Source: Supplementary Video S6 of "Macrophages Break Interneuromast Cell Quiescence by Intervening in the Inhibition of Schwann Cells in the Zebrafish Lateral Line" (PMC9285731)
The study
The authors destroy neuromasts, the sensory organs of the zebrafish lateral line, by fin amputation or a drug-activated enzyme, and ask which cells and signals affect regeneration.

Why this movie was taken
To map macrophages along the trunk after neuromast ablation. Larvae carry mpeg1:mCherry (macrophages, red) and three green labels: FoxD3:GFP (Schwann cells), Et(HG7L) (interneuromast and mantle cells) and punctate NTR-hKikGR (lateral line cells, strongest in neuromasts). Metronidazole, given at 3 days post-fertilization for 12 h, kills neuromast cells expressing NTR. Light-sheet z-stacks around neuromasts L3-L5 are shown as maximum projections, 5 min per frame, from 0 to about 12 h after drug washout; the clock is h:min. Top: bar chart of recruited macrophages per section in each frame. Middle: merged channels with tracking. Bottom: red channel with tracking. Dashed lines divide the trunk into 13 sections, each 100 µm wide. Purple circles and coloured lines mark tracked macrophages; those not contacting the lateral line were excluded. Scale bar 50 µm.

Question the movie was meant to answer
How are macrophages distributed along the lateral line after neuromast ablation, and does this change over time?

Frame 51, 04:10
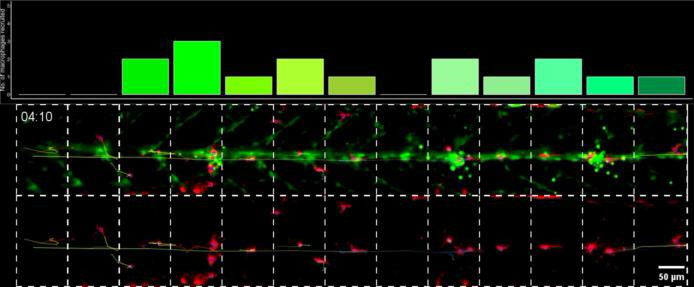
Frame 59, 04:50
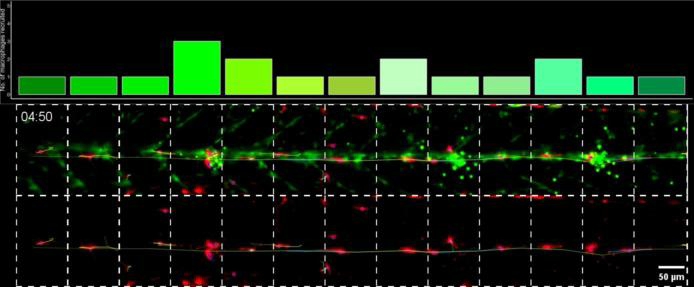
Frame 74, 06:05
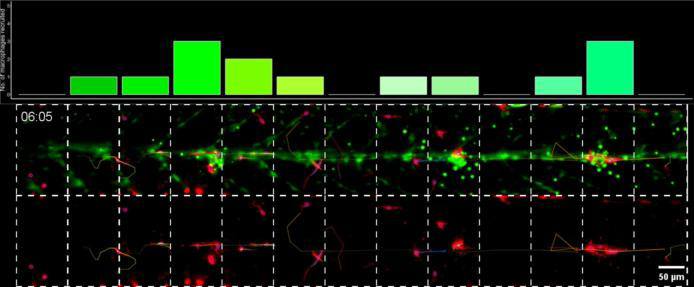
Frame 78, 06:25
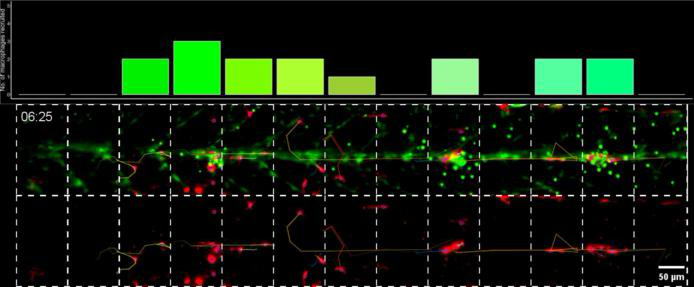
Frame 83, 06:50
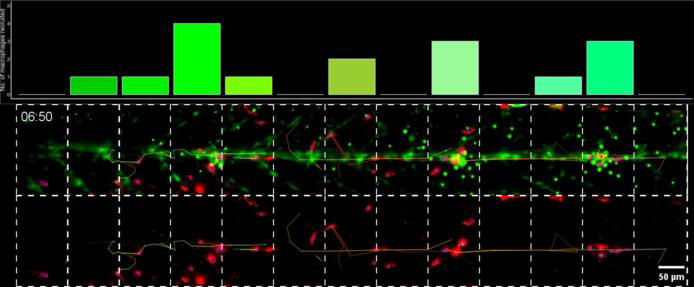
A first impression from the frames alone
Discrete NTR-hKikGR-like puncta appear across trunk tissue far from the lateral line and then stay in place. In the frames, puncta first ring the middle and third neuromasts. From about 04:00-07:00 similar round puncta appear throughout the tissue, most densely around the third organ and least densely beyond the first. They are similar in size, widely spaced and, in the close-up, stay in nearly the same places late in the movie. Meanwhile the oblique GFP-positive strands fade, so a simple rise in display gain does not explain it. Debris diffusing or carried from dying neuromasts should thin with distance and move with macrophages. A field of stationary puncta could instead be living skin cells or ionocytes switching on or maturing the reporter, stress-induced vesicles, or light-induced autofluorescence. Treating puncta as neuromast debris may therefore be wrong.

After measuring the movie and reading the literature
Green reporter dots light up across the flank
In one drug-treated zebrafish larva, dozens of small green dots light up one by one and stay in place across the flank over 12 hours, which fits scattered skin cells making the same reporter better than debris spreading from the killed sense organs, although the cell type was not identified.

What could not be tested comes first: this movie is a projection without a skin marker, and the paper has no untreated or non-transgenic larva filmed in the same way. Cell identity and cause are therefore inferred, from one larva.

The larva carries a killing enzyme fused to a fluorescent protein under a claudin-b promoter, meant to mark lateral line cells, in which it forms bright dots. The first reader saw similar dots fill the flank far from the line. They do. Dots away from the cord rise from 7 to 42, with the same trend at two other thresholds; 45 of the 52 that survive to the end appear after frame 44. The display range is stable while cord and strands dim. They stay put: 47 of 52 move no more than 5 um, and they brighten over about 2.5 h.

Do they arrive from elsewhere? With drift corrected locally, 1 of 48 births had a neighbouring dot that vanished, no more than at random positions; 20 of 48 had a faint dot in place for most of the preceding hour. This argues against carried debris in the far field, but less so for the first ring around each organ, where births are earliest, and red cells visited 11% of sites shortly before birth against 3% of controls.

The paper's figures show that off-line dots belong to the line. They occur in amputated, undrugged larvae, in the 3-day-old line, at the zero time point of treatment, near the surface in side views, and over broad polygonal flank cells after the drug. Some of these are clusters of fine granules, unlike the single round dots here. The passages read do not comment on them.

An earlier skin line provides the precedent: the same fusion protein gathers into spots beside superficial skin nuclei, fades under metronidazole and partly returns after withdrawal (PMC3105106). The best reading, at about 70%, is that scattered skin cells accumulate reporter after washout, with age, or both. Light-induced fluorescence and slow entry of the skin into the light sheet remain possible: births bunch in hours 5-10 and neighbours are only slightly more alike than shuffled pairs. Spacing did not prove one dot per cell, and no paper on claudin-b in skin was found.

What is new is small: the timing of individual dots. The practical lesson is that in this line a green dot off the lateral line should not automatically be read as a lateral line cell or its debris.

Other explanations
1) Debris shed or carried from neuromasts, about 10% for the far field, more for the rings close to each organ. For: earliest births lie near organs (median frame 58 within 25 px versus 99 beyond 75 px; overall rho 0.23, p = 0.10); red at the site within 1 h before birth in 11% versus 3% of controls. Against: 1 of 48 candidate movers, as at random; slow rise.
2) Light-induced autofluorescence or stress vesicles, about 8%. Against: similar dots in confocal stills, little red in new dots (display scaling limits this). Control missing.
3) Skin layer drifting into the light sheet, about 8%. For: births bunch in hours 5-10, and neighbours within 50 um differ by 1.9 h versus 2.2 h shuffled, slightly more alike. Against: no relation to x (rho -0.06), individual rises, about 200-um projection.
4) Return of green in converted KikGR, about 4%. Against: red at the sites 3 to 1.5 h before birth is near background (median 2-4; mean 4.4-8.8 versus random 3.1-4.3).
5) Display gain: excluded by flat statistics and dimming strands.

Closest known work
PMC3105106 (opened, passages), Tg(krt4:NTR-hKikGR): same fusion protein, small dots beside nuclei of superficial skin cells, lost under Mtz and partly restored after withdrawal. Differs: krt4 promoter, stills up to 48 h after withdrawal. Left as new: only the timing of individual dots appearing in a claudin-b line in one larva.
PMC9285731 (source, opened): same line; off-line dots in stills, not discussed in the passages read.
PMC4012211 (abstract only): KikGR fusion aggregates in tobacco cells.
PMC6778804 (opened, searched for cldnb/claudin, no match).

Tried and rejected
One-per-cell spacing: 0% closer than 5 px versus 11% after shuffling, but mean spacing in the dense region no more regular than random (p = 0.59; minimum distance p = 0.03): inconclusive. Wave from neuromasts (rho 0.23, p = 0.10) or along the body (rho -0.06): not significant. Brightness versus distance: rho -0.24, p = 0.09. Red precursor of green dots: none clear. Moving precursor: 1 of 48, random 3.2%. Video 5 and 8 counts are noisy.

